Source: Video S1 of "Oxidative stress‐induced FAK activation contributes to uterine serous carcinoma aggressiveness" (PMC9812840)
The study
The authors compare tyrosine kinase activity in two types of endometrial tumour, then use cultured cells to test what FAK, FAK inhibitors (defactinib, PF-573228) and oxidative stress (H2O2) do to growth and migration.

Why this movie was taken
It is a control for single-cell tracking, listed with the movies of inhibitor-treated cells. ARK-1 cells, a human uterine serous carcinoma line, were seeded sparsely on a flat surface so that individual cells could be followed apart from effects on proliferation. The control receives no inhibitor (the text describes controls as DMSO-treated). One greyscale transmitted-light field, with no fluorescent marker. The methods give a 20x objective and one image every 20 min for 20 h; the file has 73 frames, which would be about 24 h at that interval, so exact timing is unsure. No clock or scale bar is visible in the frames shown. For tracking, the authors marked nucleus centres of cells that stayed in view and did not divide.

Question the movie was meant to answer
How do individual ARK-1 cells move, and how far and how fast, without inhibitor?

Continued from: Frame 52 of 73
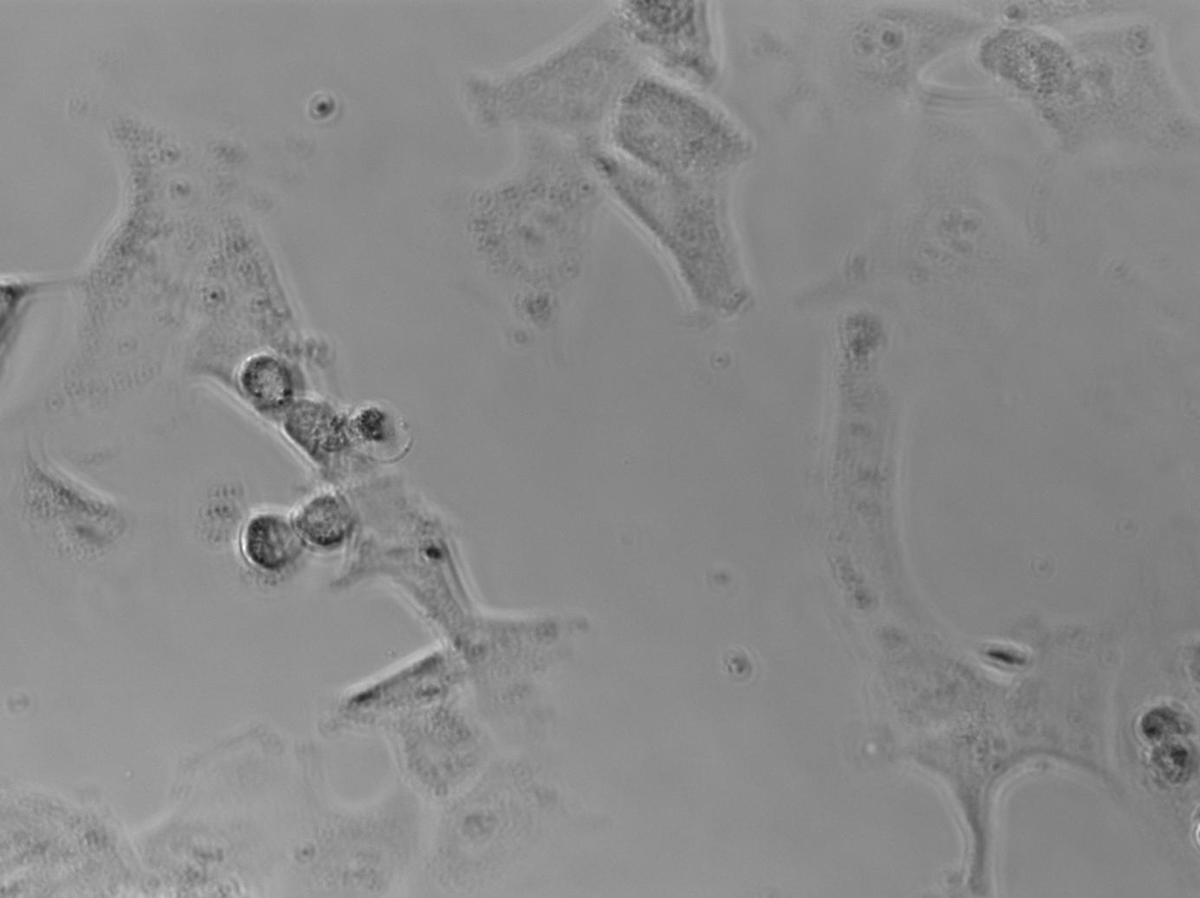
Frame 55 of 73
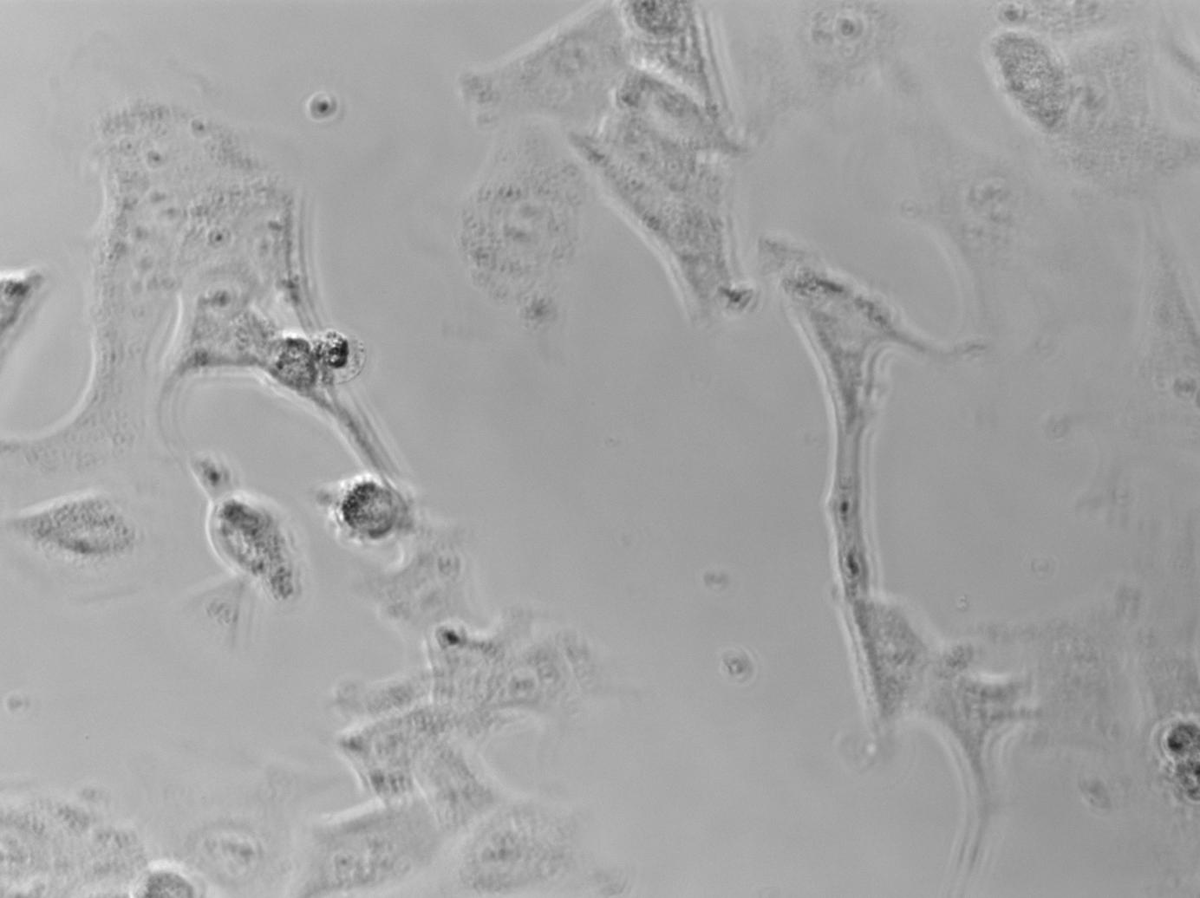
The spherical pair beside the clump finally separates and regains adhesion, which fits living daughters with delayed respreading better than death. The left member flattens, rounds up within the next interval, then elongates with a process ending in a dark foot and a faint fan on the opposite side, so early adhesions probably formed, failed and re-formed. Its partner grips with short processes but stays rounded at the tip of a new clump process.

The clump's smooth sphere also flattens, and a cell there now spreads behind an inward-bowed edge, so simple detachment is unlikely. The balloon never spreads, as expected of dead remains, though its dark contents shift into lobes.

At the right, the tall column thins into a beaded strand between a branching upper lamella and a thicker lower body. Opposing traction probably stretches it, though two overlapping cells cannot be excluded. The compact upper-right cell loses its taut fibres and turns upright, while a new rounded cell at the bottom edge may be entering mitosis.

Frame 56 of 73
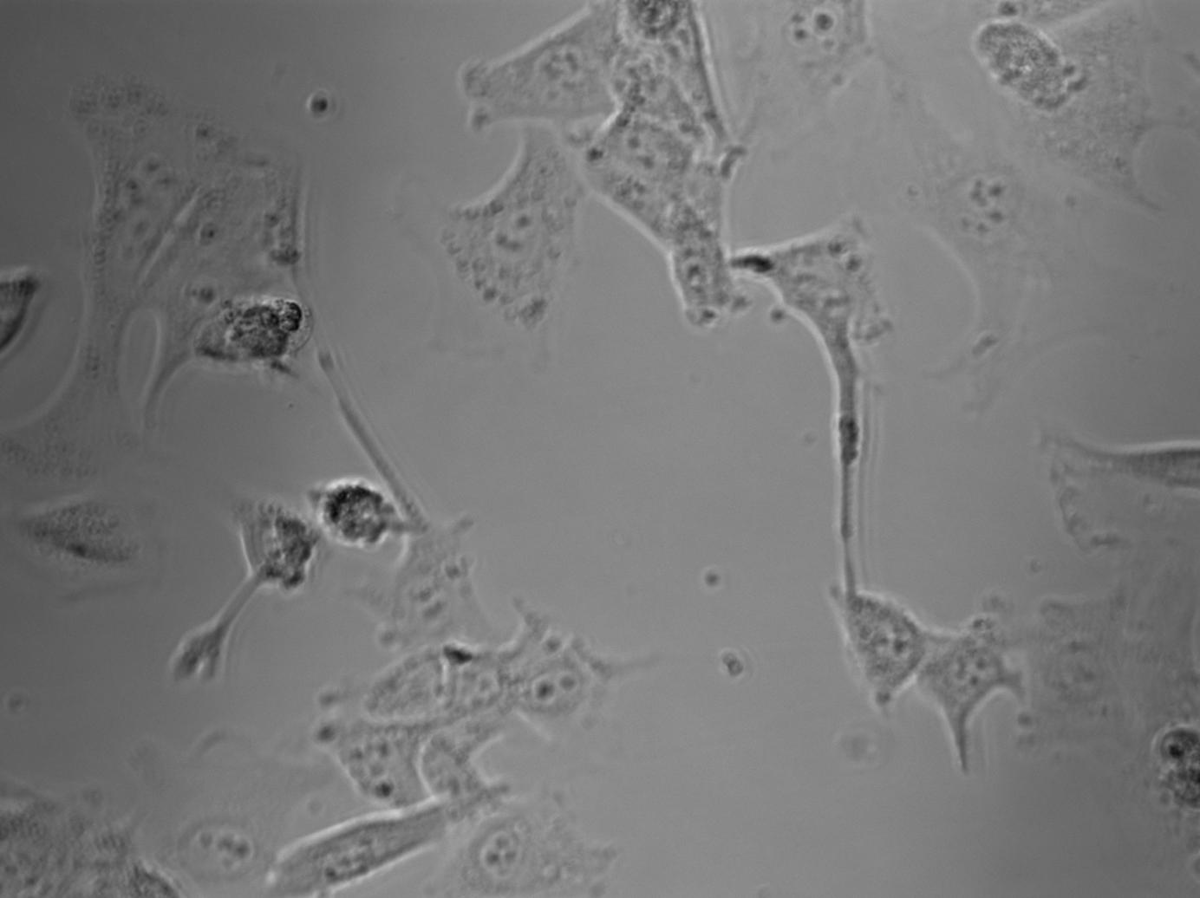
The left member of the delayed pair switches its anchorage. Its upper dark foot is gone, while the faint fan below has become a splayed foot on a long stalk, and the granular body has moved toward its partner. The fan was therefore probably a working adhesion. The partner stays rounded and granular, so its respreading still lags.

The process beside it now tapers off short of the clump and runs into the faint cell below, so it is more likely that cell's stretched tail than the clump process I described. The balloon presses against the granular clump cell; engulfment is possible but unproven.

At the right, the column's upper end retracts its long arm and meets the top cluster through a dark tip, while the beads shift upward along the strand, suggesting cytoplasmic redistribution. A lower-group cell contracts into a ridged spindle, and the bottom-edge sphere is no longer distinct, leaving mitosis unsupported. Lighting and focus jump again, so the elapsed time may be longer.

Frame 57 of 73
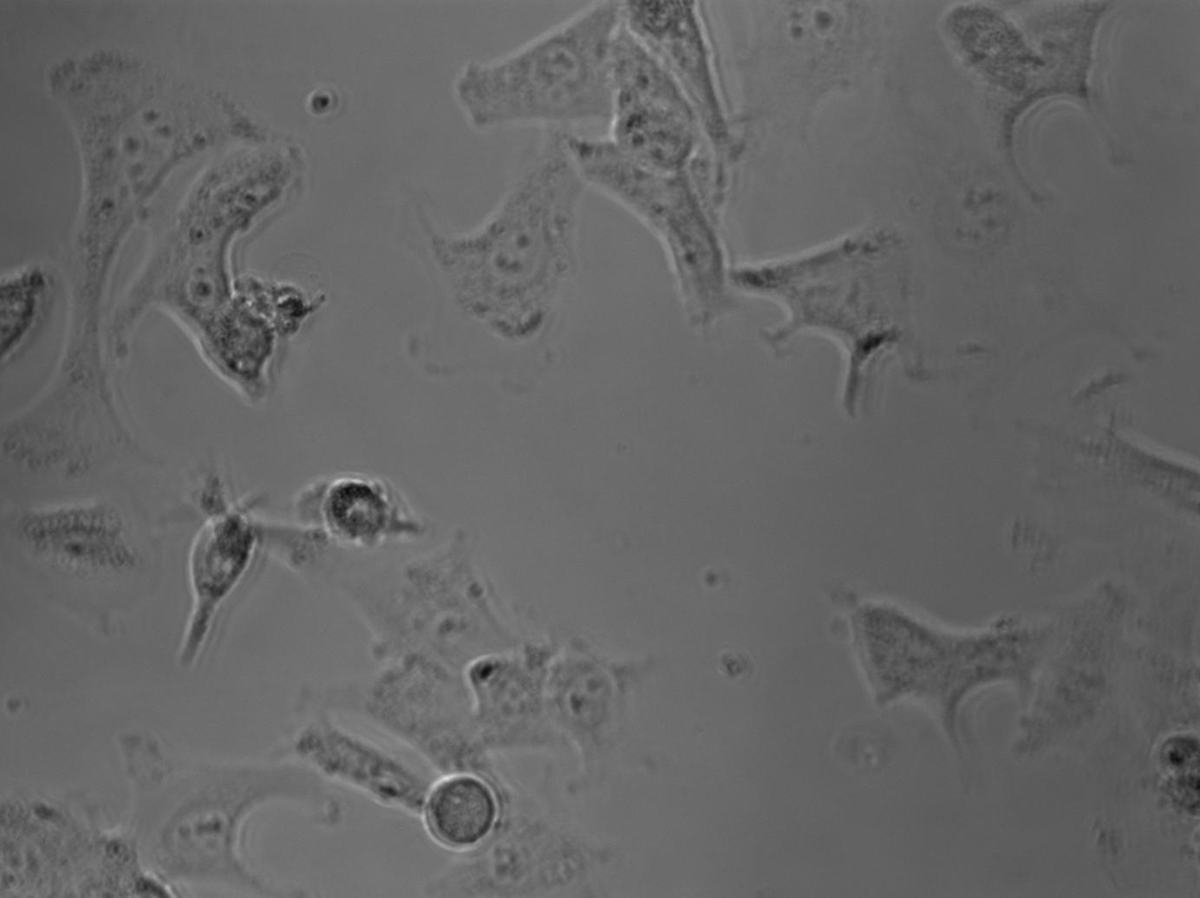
Anchored processes let go across the field, and their recoil reshapes several cells. The strand joining the two bodies of the right-hand column parts from the lower body; a short tail is left on the upper one, with a dark mass at its base, probably the bead pulled back by tension. Both bodies stay spread, the lower against its neighbour, so two linked cells now look likelier than one stretched cell.

In the lower group, the ridged spindle is replaced by a smooth sphere at its inner end, while a neighbour narrows into a new spindle. The earlier contraction may therefore have preceded mitotic rounding, though no metaphase plate shows.

The faint cell beside the delayed pair loses its long tail. The pair's left member thins its lower foot but extends new processes upward and toward its partner, which remains rounded. The balloon's wall is hard to see here, and its lobed, granular remains stay stuck to the clump cell; tilt or focus could hide so thin a wall, so rupture is not shown. The upper-right broad lamella contracts into an arch with a curved tail.

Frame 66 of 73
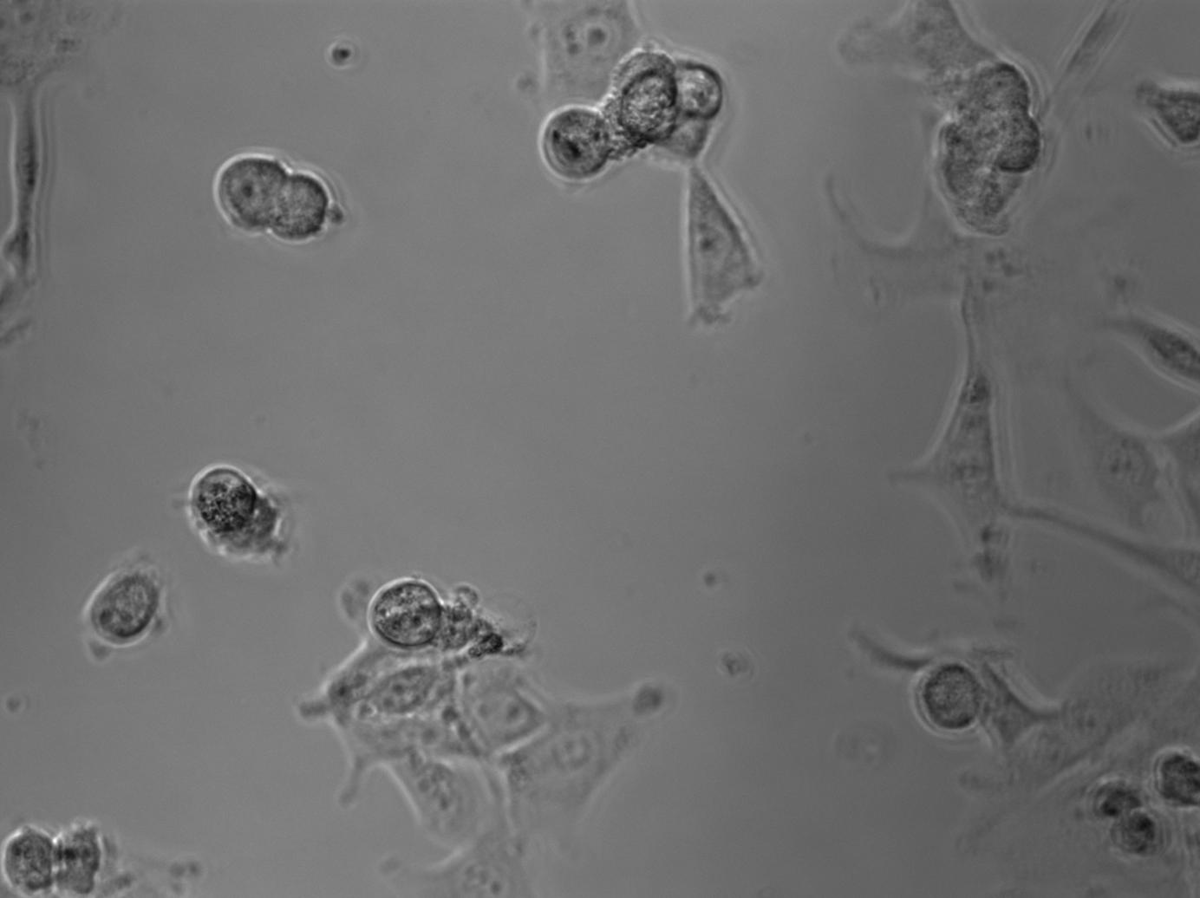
Rounding sweeps through the field, leaving few cells crawling uninterrupted. In the top cluster, a sphere with a probable metaphase plate gives way to smaller spheres, and the spindle below it withdraws and probably becomes the leftmost new sphere. The lower-group sphere becomes two bodies after about four frames; a larger sphere then takes its place and cleaves within two frames, probably a second cell dividing. A sphere at the lower right also cleaves, and its daughters reflatten within two frames; at the upper right, two large lobes become four.

At the left, the smooth cell leaves the clump as a free spindle, rounds around one lingering tail, then becomes two-lobed. Nucleoli still show as it rounds, just one interval earlier, so loss of grip is at least as likely as mitosis; interphase cells also round up when adhesion partly fails (PMC10165398). The far-left cell thins into a long strand that finally releases, and the spindle beside its foot, probably once half of the left pair, rounds with short processes.

The granular clump cell reaches the lower group with the dead remains still stuck to it. About half that distance comes in one interval that leaves it round beside the delayed pair, probably passive; it then elongates, so it is living. The delayed pair loses its processes and stays round, so failing cells are again possible.

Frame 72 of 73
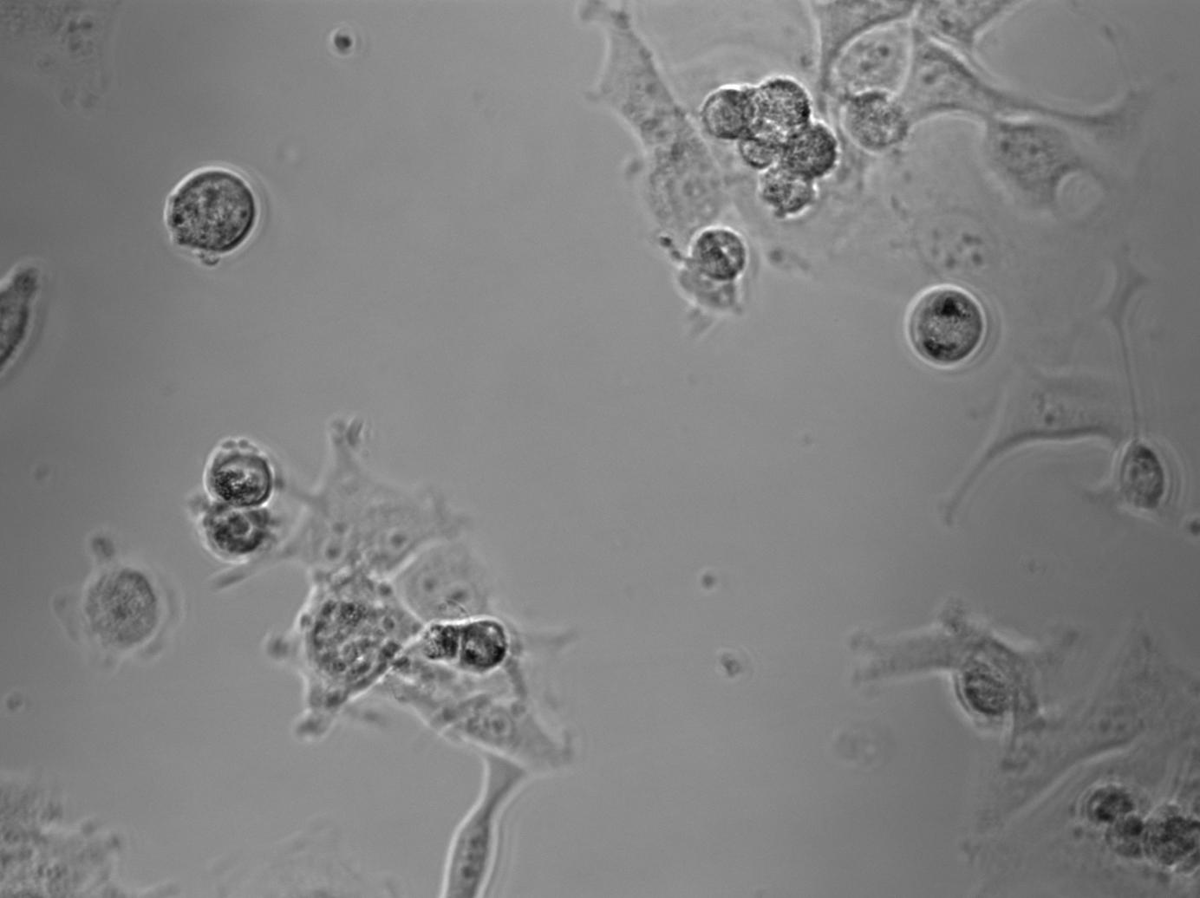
Mitosis still dominates, but one two-lobed cell recombines. The upper-left pair separates into two spheres, briefly looks three-lobed, then its lobes merge into one sphere with small blebs and roughly their combined volume. A nucleolus-like spot shows in the larger lobe along the way, and mitosis normally disperses nucleoli, so pinching and blebbing of a detached interphase cell is at least as likely as a regressed furrow; engulfment or overlap could look similar.

Others exit normally. The triangular cell below the top cluster detaches as a sphere, stays round for about three frames, then cleaves, and a thin margin already spreads beneath it. The lower-right sphere splits and reflattens over about four frames, while the bottom-left pair respreads as a broad lamella. In the lower group, a smaller sphere cleaves and its daughters flatten within about two frames, while the large sphere flattens without clear sisters, so its division is unproven.

The rounded cell at the far left keeps a faint adherent skirt, so it still grips the substrate. The delayed pair beside it does not: its two bodies stay round and touching, reached only by a process from the lower group. At the right, a new sphere with dark patches at opposite ends may be mitotic, though attached debris is possible.

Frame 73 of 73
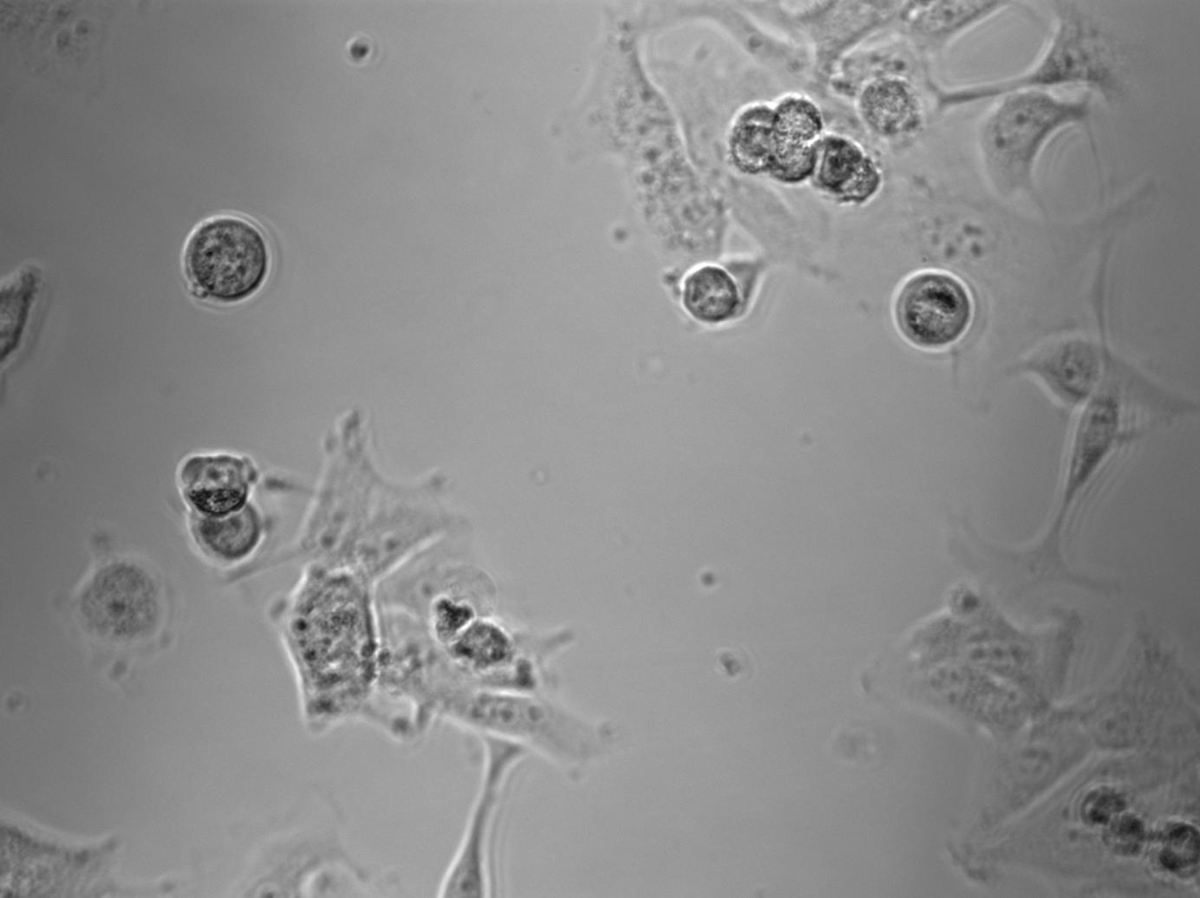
The movie ends with cells at two extremes: rounded cells that barely grip, and spread cells pulling on anchored processes. The upper-left sphere stays single, loses most of its blebs and shifts by more than half its diameter without spreading. A loose speck nearby also moves, but less, while debris fixed to the substrate lower down does not, so this is probably passive drift of a detached cell. It does not tell a failed division from interphase rounding. In the right-hand sphere, a dark band now lies near the middle, making a metaphase plate likelier than attached debris.

Below the top cluster, an angular flat margin spreads beside one remaining sphere, as if one daughter has readhered first. The skirted cell at the far left keeps its grip. In the delayed pair, the lower body becomes smooth, while dark granules band the upper one; rotation or uneven health could explain this.

At the right, the arched cell releases its long tail and compacts. The oval cell beside it moves up along its anchored process, growing a tail behind, the clearest travel here. Even uninhibited, many cells spend much effort rounding and re-anchoring rather than advancing.

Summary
ARK-1 cells crawl as adherent cells generally do: lamellae spread, adhesions hold and contractility pulls, probably through actin, integrins and myosin II. Much of the movement here comes when an anchor fails. The central cell lost its upper process by frame 4 (about 1 h at the nominal 20 min) and its lower one by frame 12 (3.7 h), each time growing a new lamella in another direction. Its body centre shifted by roughly two of its own mitotic diameters up to frame 11, then hardly at all until it divided. A spindle lurched forward on tail release before frame 30 (9.7 h), and a taut tail recoiled by frame 42 (13.7 h).

Mitosis repeatedly interrupted crawling. Cells rounded, cleaved and often reflattened within a few frames. The central cell divided before frame 30, and its daughters separated by frame 38 (12.3 h). Cells also met neighbours, lost their polarity and set out again. Rounding was especially widespread from frames 57 to 73 (18.7–24 h), though not all of it need be mitotic. Lighting and focus jumps, as at frames 36, 43 and 56, the last with a small shift of the field, make these times approximate.

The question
The movie answers this partly. It shows how uninhibited cells move: intermittently, by extending lamellae or processes, anchoring, then releasing a tail (frames 2–12, 21–30, 42 and 72–73). Persistence looks low, because fronts often turn and contacts redirect cells. Clearer travel comes from the newcomer at the left edge (frames 30–36) and the cell leaving the clump (43–50). The granular cell also reached the lower group (57–66), but about half its displacement came in one step that left it round, so part was probably passive.

It does not give distance or speed in real units, since there is no scale bar or clock, intervals may be uneven, and no full set of nucleus tracks was made. Few cells stay both isolated and undivided. One control field also cannot show what FAK contributes.

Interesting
1. A lower-right cell rounded, cleaved into two equal bodies, then became one sphere of about their combined volume and respread (frames 14–21). This could be furrow regression, yielding a binucleate cell. Confidence is moderate, because a daughter could have slipped under a neighbour. The upper-left cell that became two- and three-lobed, then one sphere (65–73), is a weaker case: nucleoli showed as it rounded, so it may have been a detached interphase cell pinching and blebbing. Labelled histone, tubulin and membrane would show spindle poles and nuclear number.

2. A probable daughter pair beside the clump stayed mostly rounded from frame 43 to the end, with brief, reversible attachment around frames 53–57, while other daughters flattened within a few frames. Readhesion may have failed through poor substrate access, stress or cell damage. Confidence in the delay is moderate; in its cause, low. Paxillin imaging with a viability dye, and replating on defined matrix, would separate these.

3. A living granular cell appeared to carry dead remains to the lower group (frames 57–66), and such remains are still there at frame 73. A fragment with the same thin-walled balloon was already in the left-hand clump at frame 1, so the cell probably picked up old debris. This may be simple sticking or attempted engulfment. Carriage is fairly likely, engulfment uncertain. Annexin V, a pH-sensitive corpse label and confocal sections would test it.

